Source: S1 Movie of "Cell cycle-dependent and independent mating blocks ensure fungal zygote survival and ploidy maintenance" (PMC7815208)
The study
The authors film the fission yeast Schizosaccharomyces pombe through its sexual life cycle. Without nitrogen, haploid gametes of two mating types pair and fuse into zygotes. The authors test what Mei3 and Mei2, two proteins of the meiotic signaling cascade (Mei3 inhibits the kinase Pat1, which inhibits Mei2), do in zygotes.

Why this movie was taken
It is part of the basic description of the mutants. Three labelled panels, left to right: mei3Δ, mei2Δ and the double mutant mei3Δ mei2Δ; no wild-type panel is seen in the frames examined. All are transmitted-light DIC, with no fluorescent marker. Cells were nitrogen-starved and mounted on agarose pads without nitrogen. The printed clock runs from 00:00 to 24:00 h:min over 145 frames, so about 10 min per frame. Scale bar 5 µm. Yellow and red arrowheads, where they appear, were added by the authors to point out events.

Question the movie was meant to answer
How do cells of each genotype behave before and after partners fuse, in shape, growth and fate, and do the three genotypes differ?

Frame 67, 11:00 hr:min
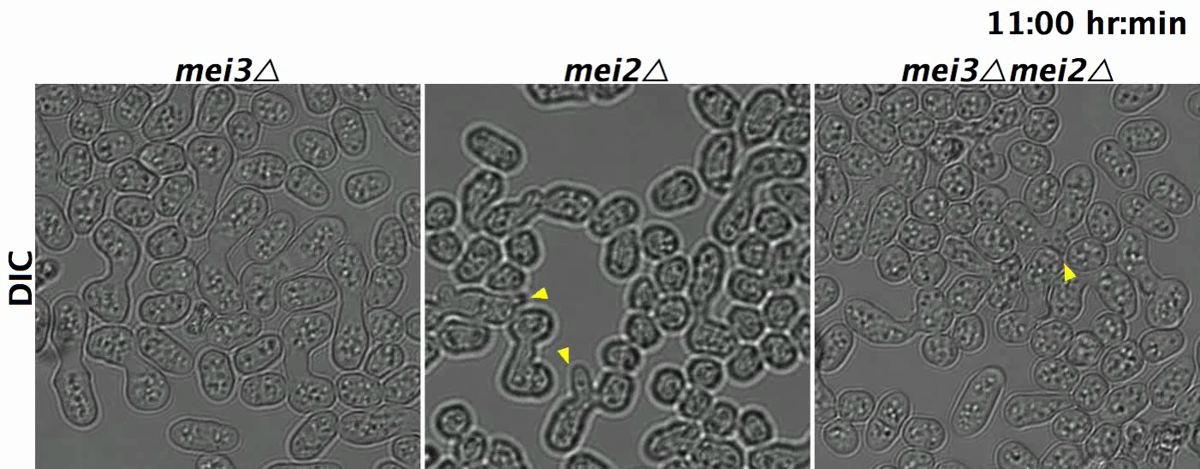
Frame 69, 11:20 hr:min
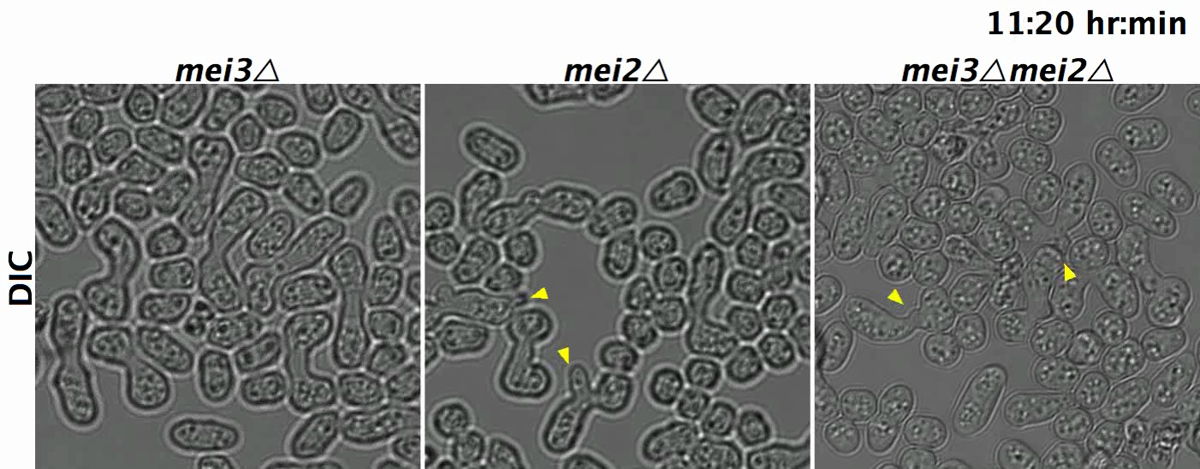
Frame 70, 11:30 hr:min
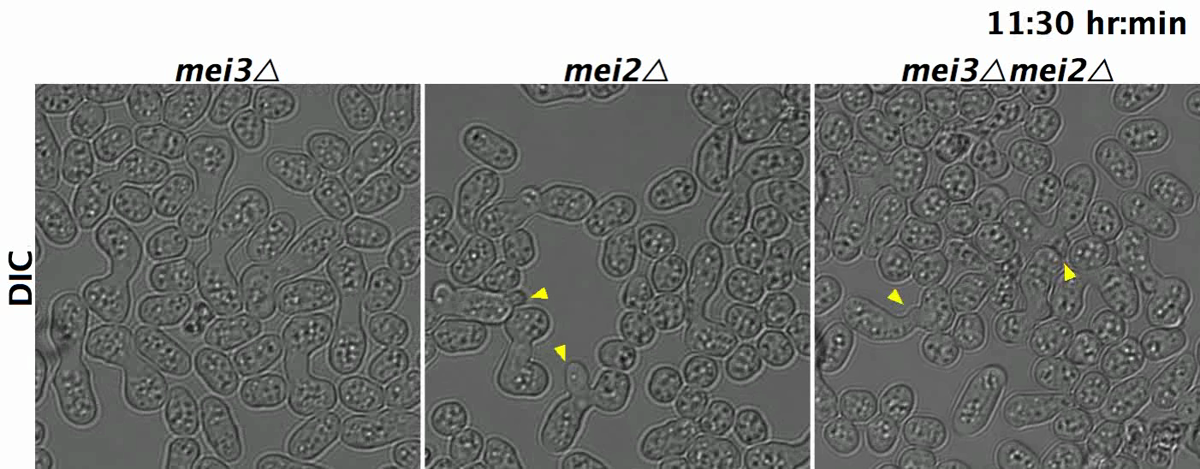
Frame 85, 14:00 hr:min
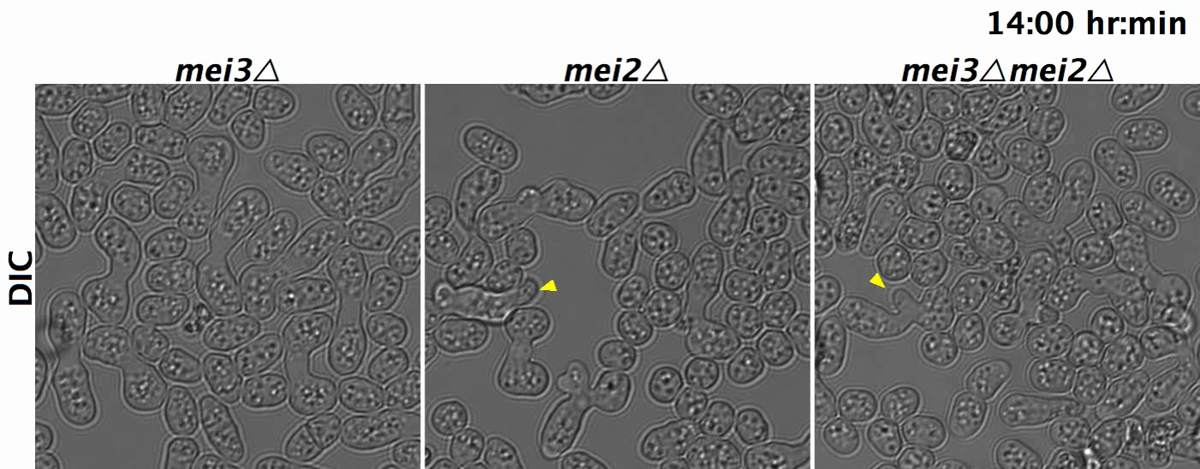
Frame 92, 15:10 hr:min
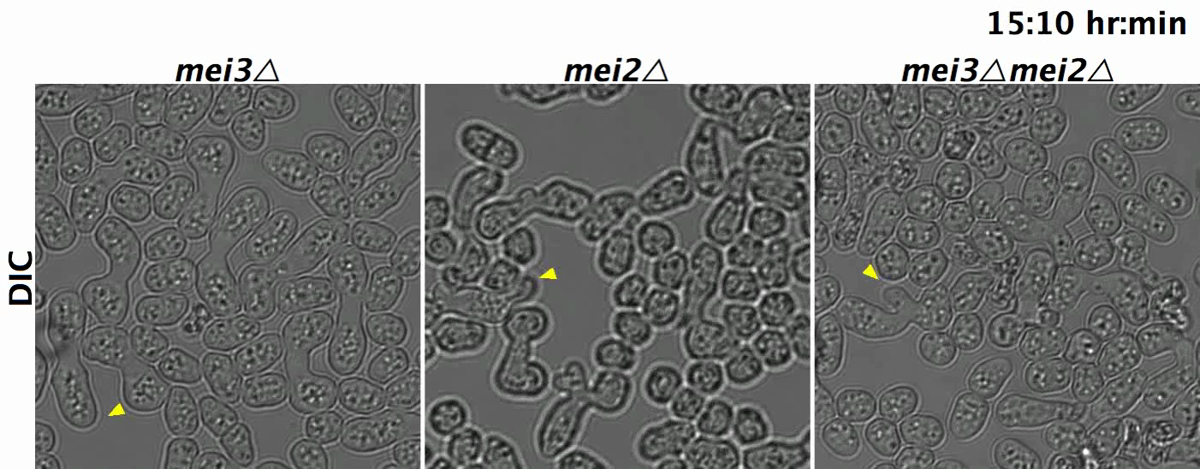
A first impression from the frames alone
Zygote division appears only in mei2Δ, not in mei3Δ or the double mutant. Seen: two mei2Δ zygotes septate and separate (about 12:20 and 18:30). No zygote division is recognised in the other two genotypes, although an unfused mei3Δ rod divides late in the same field. If Mei3 acted only by freeing Mei2, the double mutant should resemble mei2Δ. Inference: Mei3 has a Mei2-independent job, perhaps helping zygotes leave G1 through Pat1 inhibition. Few examples and crowding in the double mutant limit the strength.

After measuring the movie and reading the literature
Zygotes lacking Mei2 divide, but need Mei3
Some fission yeast zygotes that cannot start meiosis because they lack Mei2 divide in two like ordinary cells, but almost never if they lack Mei3; the source paper already reports and explains this.

Starved fission yeast partners fuse and normally go straight into meiosis. The first reader noticed fused cells dividing in two only in the mei2Δ panel, and inferred that Mei3 does something besides freeing Mei2.

What this field cannot do comes first: by hand, 2 of 8 followed mei2Δ zygotes divide, against 0 of about 8 mei3Δ and 0 of 3 double-mutant zygotes. Such counts are compatible with chance, and crowding and lysis prevent a full census of the double mutant.

The two divisions are real. One zygote at upper right, unmarked by the authors, has an open neck at frames 48-62, a faint cross-wall at 70-74 and snaps apart at frame 75, 12:20. A second, marked by the authors, shows a septum from frame 105 and separates at 112, 18:30. The grey-level step across its neck rises from below 10, except one defocused frame, to 25-45. Other mei2Δ zygotes show no septum, and several grow projections. mei3Δ zygotes stay open-necked although an unfused neighbour septates. Focus is worse in the mei2Δ panel, but both separations last.

Other movies agree. Myosin rings form in mei2Δ zygotes, and in sampled double-mutant frames only in unfused rods. Two pat1Δ mei2Δ zygotes divide; none is recognised dividing in the triple mutant.

The source paper reports and plots this. About a third of mei2Δ zygotes divide, about 1% of mei3Δ and none visible in the double, n>300; thus 'only' should read 'almost only'. Zygotes without Mei3 stay at 2C, whereas many mei2Δ zygotes reach 4C. mei2Δ zygotes that pass S phase divide, while those held in G1 grow projections. Starved diploids behave alike.

The inference is half right. A Mei2-independent role of Mei3 in leaving G1 is the authors' own conclusion. The proposed route, Pat1 inhibition, is contradicted: without Pat1, division still depends on Mei3 and zygotes lacking all three stay at 2C. Mei3 is not the whole story, because two-thirds of mei2Δ zygotes do not divide and Puc1 rescues only a minority of double-mutant zygotes. Mei3's molecular target is untested here.

The nearest other paper opened gives the older view that mei2Δ blocks premeiotic S phase (PMC6170507), which the source revises for zygotes. Nothing new is left: the finding is real and already published.

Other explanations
1. The first reader's route (G1 exit through Pat1 inhibition): against, zygotes lacking Pat1, Mei2 and Mei3 almost never divide and stay at 2C; about 3%. 2. Chance in few zygotes: cannot be excluded from this field (2 of 8 against 0 of about 11), excluded by n>300 in Fig 1B; about 1%. 3. Lysis or crowding pre-empts division in the double: limits the movie count, but mei3Δ zygotes rarely lyse and also rarely divide, and double-mutant zygotes are 2C; about 2% as main cause. 4. Focus or display artefact: defocus is concentrated in the mei2Δ panel, but both separations last to the final frame; under 1%.

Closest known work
PMC7815208 (source; opened): same observation, counted, same Mei2-independent conclusion; it goes further by showing Pat1 independence. PMC6170507 (opened): states the earlier view that mei2Δ blocks premeiotic S phase on starvation; no zygote division or Mei3 role in the passages read. Other hits seen only as abstracts; none closer. Left as new: nothing.

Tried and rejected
First suspected the 12:20 division was a misread yellow-arrowed mating projection; those zygotes do not divide, but a different, unmarked zygote at upper right separates at frame 75. A septum in the rod beside zygote 2 from about frame 100 is an unfused cell and was not counted. No automated zygote census: crowded DIC without a fusion marker does not allow it. Not run: a blind septum detector in all panels. Expressing Mei3 in double-mutant zygotes, the first reader's test, cannot be run here and I did not find it as such in the paper; the mei2Δ zygotes serve as the Mei3-positive comparison.

